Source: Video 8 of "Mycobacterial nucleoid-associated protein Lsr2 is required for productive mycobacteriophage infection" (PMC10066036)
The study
The authors use live-cell fluorescence microscopy to follow phage infection in single Mycobacterium smegmatis cells, and test what the host nucleoid-associated protein Lsr2 does in it.

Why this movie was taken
It shows wild-type (lsr2+) cells given a short pulse of concentrated phage (10^7 p.f.u./ml, MOI about 10) in a CellASIC microfluidic chamber at 37 °C; a separate movie shows cells lacking lsr2. Cells express MalI-mNeonGreen (green), which binds seven MalO sites carried by the lytic Fionnbharth-MalO phage, so it can mark phage DNA. Uninfected cells show diffuse green, and most also have a focus near a pole, probably aggregated reporter rather than phage DNA. Phage particles are stained with SYTOX Orange (shown red). Green is overlaid on phase contrast, single panel. The clock appears to be hours:minutes, 00:00 to 05:43 over 50 frames, about 7 min apart if evenly spaced. Scale bar 5 µm. Identification rests on the file name; the frames carry no strain or dose label.

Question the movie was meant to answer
After exposure to phage, where and when does the green signal change inside the cells, and what happens to the cells?

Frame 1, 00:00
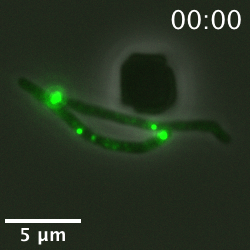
The living parts here are rod-shaped *M. smegmatis* cells, which grow from their poles, and a lytic phage whose DNA must cross a thick, waxy envelope, replicate using host resources and finally release progeny by lysis. The cells make MalI-mNeonGreen, a DNA-binding reporter that is diffuse until it finds MalO sites. Each incoming phage genome carries seven, so it should gather a small focus, and replication should enlarge that focus by adding binding sites while draining the diffuse pool. The wider study asks what Lsr2, a nucleoid-associated protein that in other work binds AT-rich DNA and silences foreign genes, does during this process. These cells have it.

At time zero the cells look intact: long, phase-dark rods with dim reporter throughout, so most MalI is probably still unbound. The very bright spot where the two filaments meet and the one at the far end of the lower, curved cell fit polar reporter aggregates. The smaller spots, one partway along the upper filament and two inside the curved cell, are ambiguous: early phage genomes or minor aggregates. No SYTOX-stained particle is evident, so adsorption cannot be placed. A focus that appears anew or expands away from a pole would be better evidence of replication than brightness now.

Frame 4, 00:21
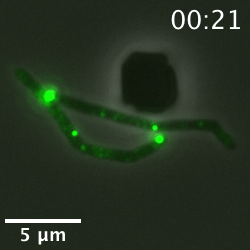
The cells are still growing, so any phage already inside has not yet shut down host wall synthesis. In 21 minutes the upper filament's end segment, outward of its small bright spot, gains about 0.5 µm, as expected for mycobacterial tip growth. The curved cell gains nearly 1 µm end to end; one end is a free tip that runs on past the upper filament's polar aggregate. Its middle bows outward, probably because it lengthens while it is held against the neighbour on both sides of the bow.

MalI-mNeonGreen gives no sign of phage DNA amplification. The two polar foci and the brighter small spots, one in each cell, persist without enlarging, and the diffuse pool remains. Those small spots could be minor aggregates or single, unreplicated genomes; persistence alone cannot separate them. Fainter specks, including some in the upper filament, come and go between time points, so they cannot be counted as new genome arrivals. With no SYTOX-stained particle visible, this is either an early stage before replication or cells not yet productively infected.

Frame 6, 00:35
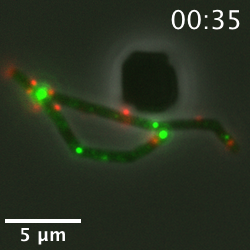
The phage pulse has now reached the cells, and infection is at the adsorption stage. SYTOX-stained particles first show at 00:28, two of them near the bright polar reporter aggregate, and by 00:35 about ten lie against the envelope. Several surround that aggregate, where the upper filament's pole touches the curved cell, so either cell may be the host. Others sit on the curved cell's outer tip beyond it, along the upper filament's side, near that filament's far tip and near the curved cell's other pole. Poles may bind phage well, but loosely attached or passing particles cannot be excluded.

The small MalI foci recorded earlier preceded visible phage, so they are more likely minor reporter aggregates than genomes, which I left open before. The brightest one in the curved cell moves sideways mainly because the cell bows; along the cell it shifts about 0.8 µm after 00:21 and meets its fainter companion. A new faint MalI spot beside a particle near the upper filament's far tip could be an injected genome, but needs to persist. No focus has expanded, so replication is not evident, and the cells remain intact.

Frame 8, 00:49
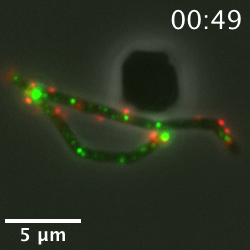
Infection is probably moving from adsorption to genome entry. More SYTOX-stained phage have attached, including two at the upper filament's bend and one along its side by 00:42. At 00:49 that filament shows new discrete MalI spots. One lies just inside the wall beneath a particle in place since 00:35, and another is next to a blurred SYTOX patch midway along its inner part. A third new spot lies near SYTOX signal at the curved cell's outer tip. Such pairing fits MalI binding MalO sites on DNA that has just crossed the envelope, roughly 15–20 minutes after particles first appeared. The candidate near the upper filament's far tip has now persisted for three time points, strengthening its case.

The curved cell also gains a mid-arc spot and spots within about 1 µm of the SYTOX patch at its end near the upper filament, while its diffuse reporter looks slightly dimmer, perhaps through recruitment. The small focus beside its bright old one is the earlier companion separating again. Most new spots have a single time point behind them, so some may be transient clusters. All remain small, so replication has not visibly begun, and the cells are intact.

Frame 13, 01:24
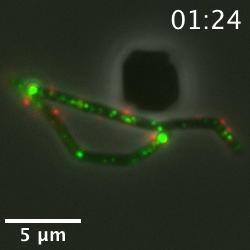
The upper filament now carries more phage-DNA-like signal, and it builds up beside attached phage. Beneath the long-standing particle on its side, one MalI focus becomes a cluster of two or three by 01:10. Next to the blurred SYTOX patch, a single spot gains a neighbour by 00:56 and becomes a short row by 01:24, and more spots appear toward the far tip. This fits genomes staying near their entry sites, either with several arriving there or with the first rounds of copying. The foci stay small and separate, so extensive replication is not evident. The filament's polar aggregate has shrunk to about half its earlier size, as if reporter were leaving it for phage DNA, though focus may contribute.

The curved cell follows near one end, where MalI spots collect beside attached phage by 01:24. Its mid-arc spot is gone by 01:03 and its paired foci converge into one at the bend; those spots now look more like reporter clusters than genomes. The spot near its outer tip blurs out of view.

SYTOX signals fade, through DNA release, detachment or bleaching. All cells remain intact, but growth has dropped sharply: the upper filament's end segment gained about 0.9 µm in the first 35 minutes and only about 0.2 µm in the last 35.

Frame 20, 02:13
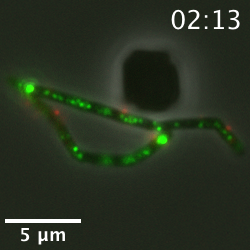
Phage DNA has probably begun to amplify in both filaments, at several separate sites. In the curved cell's arc, between its bend and the phage-bearing end, a MalI patch lies about 2.5 µm from that end at 01:31. By 02:13 it has widened into a soft zone nearly spanning the cell and moved inward to about 3.9 µm, with more signal widening behind it. Accumulating DNA copies would add MalO sites and enlarge such zones, but this one does not grow in place: phage DNA is probably spreading away from entry sites near that end, by a means the movie does not show. Several zones could come from independent infections at this dose. In the low-dose companion movie, however, one focus beside a single bound particle also multiplies and spreads into several zones.

In the upper filament, the cluster beneath the long-attached particle spreads into a patch of many puncta roughly 1.5 µm long, and the mid-filament row becomes denser. The segment beyond the midway junction keeps small spots, perhaps because a septum separates it, yet one of them travels about 1 µm toward the junction.

The curved cell's two old foci separate again but stay compact beside the bend, consistent with aggregates; the arm beyond them shows no zone. SYTOX keeps fading. All cells remain intact and barely lengthen, with no sign of lysis.

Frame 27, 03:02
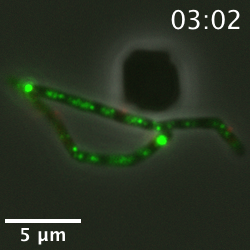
Phage DNA is probably still accumulating, now as separate compartment-like zones rather than a mixed pool. In the upper filament, scattered MalI spots near the bright polar aggregate thicken into a fourth zone, and the mid-filament row merges into a near-continuous band. The patch beside the long-attached particle stays compact and draws slightly away from it, so it need not stay at its presumed entry site. Reporter-poor gaps persist between zones, perhaps occupied by host nucleoid or other cell contents, neither of which is labelled.

The curved cell's large zone lengthens from about 1 to 1.6 µm, fitting continued copying, although DNA decondensing or neighbouring signal merging would look similar. Its smaller zone instead tightens and drifts nearly 1 µm further toward the old foci, so not every site is expanding. The arm beyond its bend still forms no zone, though it lies partly out of focus.

Beyond the junction no large zone forms, but one spot moves nearly 1 µm closer to the junction and several others now lie along the segment. Phage DNA may be spreading there at low copy, which spots this small would not reveal as amplification. SYTOX fades further. The cells no longer lengthen measurably, consistent with host growth arrest, but remain intact.

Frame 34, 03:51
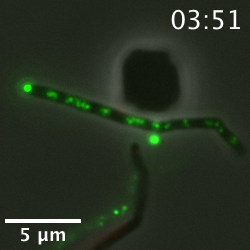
The curved filament's arc has lysed, most likely completing its infection, while the arm beyond its bend has not. The arc's MalI-marked zones are intact at 03:37 but almost gone by 03:44, when the arc pales and faint reporter haze lies outside the end with the bright polar aggregate. The envelope probably opened near there, releasing DNA, reporter and perhaps progeny, which would be unstained. The paling stops sharply at the bend, beside the two old foci, and the arm beyond stays as dark as an intact cell. A septum therefore probably lies at the bend, making this filament two cells. In phage D29, holin and two lysins drive lysis (PMC7232613), which would fit such an abrupt failure about 3 h 15 min after particles appeared.

By 03:51 the lysed arc, still rod-shaped and still joined to the dark arm, has swung away, so much of its wall survives. The polar aggregate stays behind, apparently expelled. The two old compact foci outlast the zones, strengthening their reading as aggregates, probably beside the septum; they sit off the wall outline because the cell moved between exposures.

The upper filament remains intact. Its zones tighten with darker gaps between them, perhaps through DNA compaction or packaging, while spots beyond the junction cluster only modestly.

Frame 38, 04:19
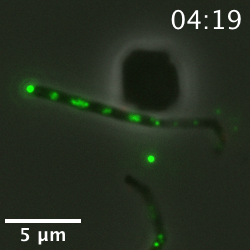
The segment beyond the junction has now lysed, about half an hour after the curved filament's arc, while the rest of the upper filament stays intact. At 04:12 it is still dark with its spots in place. By 04:19 it has paled, most MalI signal is lost, faint puncta lie outside its bend and its tip has swung inward. Failure stops sharply at the junction, which strongly supports the septum I suspected: these are two cells, each lysing on its own schedule.

That segment never built large zones, so modest reporter clustering may accompany a productive infection. Wall damage by many adsorbed phage is possible, but the delay of over 3.5 hours makes it less likely.

In the upper filament's surviving cell, mid-filament puncta fuse and the zone nearest the junction shortens, consistent with phage DNA condensing or merging. The curved filament's old foci still mark the boundary between its pale ghost and the arm, of which a short stretch remains in view and still dark. The expelled polar aggregate drifts free but stays compact.

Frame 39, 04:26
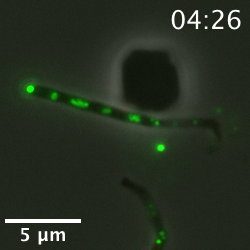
The surviving cell of the upper filament still holds its infection, about four hours after particles first appeared. It stays dark and sharply bounded, and its MalI zones keep their positions and gaps; the lobed outline of the zone nearest the junction is within flicker. Phage DNA therefore shows no measurable further accumulation here, which could mean that replication has slowed while packaging and assembly proceed, though MalI cannot report either directly. The septum evidently still seals this cell from its lysed neighbour, since the spots beside the junction remain.

The neighbour's ghost keeps slackening: its tip curls further inward and the residual MalI there dims, fitting a wall that has lost turgor and is still leaking. Two weak puncta in its shaft stay put, so some reporter or DNA is probably trapped or wall-bound. The expelled polar aggregate drifts about 1 µm without dispersing, as expected for a protein clump rather than loose DNA.

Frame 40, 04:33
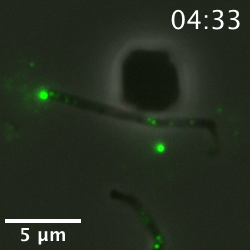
The last cell of the upper filament has now lysed, about four hours after particles appeared and roughly 15 minutes after its neighbour. At 04:26 all four MalI zones were sharp; by 04:33 they are gone, the body has paled, and reporter haze with a few puncta lies up to about 2.5 µm beyond the far pole. The envelope therefore probably opened at or near that pole, and outflow swept out phage DNA, reporter and presumably unstained progeny. The cell also shortens by roughly 1 µm between that pole and the junction, as expected when a turgor-stretched wall relaxes. Loss of every zone within one interval fits programmed lysis better than slow leakage.

The polar aggregate stays at the opened end, unlike that of the curved filament's lysed arc. The paired spots beside the junction survive too, so they are probably aggregates or septum-bound reporter, and their earlier persistence was weaker evidence for a seal than I suggested. Three cells have lysed, at different times. The arm beyond the curved filament's bend has not visibly lysed: the short stretch still in view stays dark.

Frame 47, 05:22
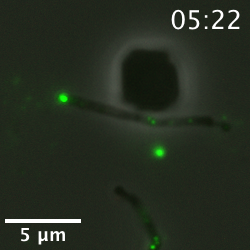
Both upper-filament cells and the curved filament's arc are now ghosts, so what changes is the breakdown of dead envelopes. Only a short stretch of the curved filament's arm, beyond its bend, still looks dark and intact; most of it is out of view. The last cell to lyse keeps shortening: its opened pole, still carrying the reporter aggregate, draws about 1.3 µm closer to the junction, mostly by 04:54. Loss of turgor alone, my earlier explanation, should act almost at once, so a slower process probably contributes. Continued peptidoglycan cutting by released phage lysin would fit, though the opened end folding or tilting would look similar.

The MalI spots just inside that pole vanish by 04:54 and the haze outside thins, consistent with DNA and reporter dispersing, helped by bleaching. The paired junction spots and the free aggregate persist, supporting their reading as protein clumps or wall-bound reporter. Between 04:54 and 05:08 the neighbour's bent tip swings outward about its bend. Its earlier inward curl was therefore probably passive motion of a limp wall, not progressive slackening. Released progeny would be unstained, so phage yield cannot be judged.

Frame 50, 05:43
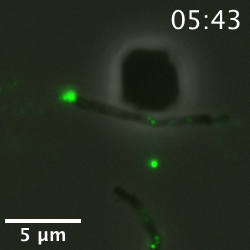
The infection cycle is over for the three lysed cells, and the remaining changes are those of dead envelopes. The last cell to lyse still shortens: its opened pole draws about 0.4 µm closer to the junction, mostly after 05:36, so this ghost keeps relaxing, being digested or folding more than an hour after lysis. The MalI aggregate there broadens into a lobed patch, probably because a composite clump is loosening or tilting out of focus; with no living cytoplasm, this cannot be phage DNA replication. The neighbour's limp tip swings into line with its body, supporting passive wall motion. The free aggregate drifts without dispersing, and the junction pair persists.

Overall, MalI first gathered as small spots near attached phage, then in two cells formed several separate zones that probably mark amplifying and spreading phage DNA. Those two cells and the upper filament's end cell all lysed. A fourth, the curved filament's arm, formed no visible zone; the little still in view looks dark and unlysed, but its fate is unknown. Lsr2 is unlabelled, so its role depends on comparison with cells lacking it.

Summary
A lytic phage injects its DNA through the mycobacterial envelope, copies it with host resources, and lyses the cell. MalI-mNeonGreen can report this by gathering on MalO sites in phage DNA. Two filaments of *M. smegmatis*, which prove to hold two cells each, began intact and lengthening, with diffuse reporter and bright foci, probably aggregates. SYTOX-stained phage appeared at 00:28 and accumulated on the envelopes, and elongation soon slowed sharply. By 00:49 small MalI spots lay beside some particles, probably newly entered genomes, though some other spots proved transient. From about 01:24 to 02:13 signal in two cells widened into several separate zones, probably amplifying DNA, and some zones moved away from the phage-bearing end. By 03:02 these zones were larger or denser, and they later tightened, perhaps through condensation or packaging. The upper filament's end cell kept only small spots, which spread along it. Lysis came abruptly and at different times: the curved filament's arc at 03:44, the upper filament's end cell by 04:19, and its neighbour by 04:33. The curved filament's arm beyond its bend stayed dark when the arc lysed, then swung mostly out of view. Limp ghosts remained at 05:43, one still shortening.

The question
Partly answered. MalI signal changes first as small spots just inside the wall, some next to attached phage (00:49, about 20 minutes after particles appear). In two cells it then builds into several discrete zones along the cell (01:52–03:02), which sharpen by 04:26. Three cells lose turgor and most MalI signal on lysis (03:44, 04:19, 04:33). A fourth shows no zone and no lysis while in view; phage sat on it, but its fate is unknown. Less certain is what each signal is: early spots overlap with reporter clusters, wider zones could include DNA spreading or merging, and unstained progeny cannot be seen. Only four cells are shown, and Lsr2 is unlabelled, so its role needs the movie of cells lacking it.

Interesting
1. Infected cells hold several separate zones that stay apart for about two hours and tighten before lysis. Each could descend from a separate entry, but in the low-dose companion movie one focus beside a single particle also spread into several zones, and here a zone drifted more than 2 µm. Host nucleoid may therefore partition spreading phage DNA. The separation is clear, its cause is a guess. Infect with two differently tagged phages and label host DNA and Lsr2 to test whether zones mix.

2. The upper filament's end cell lysed without building large zones. It may have had a smaller or poorly reported infection, or wall damage from adsorbed phage. The lysis is certain, the cause is not. Tag a capsid protein, and compare a replication-defective phage.

3. Lysis stopped at a sharp boundary inside both filaments, so a septum probably keeps one infected cell's failure from its sister. The boundaries are clear; the septa are inferred. Stain septa and follow both sisters in a wider field.

4. One ghost shortened by roughly 1.7 µm after lysis, over more than an hour. Released lysins may keep digesting its wall, though folding or tilting would look similar; my confidence is low. Label the wall with a fluorescent D-amino acid, image in three dimensions, and compare phages lacking each lysin.

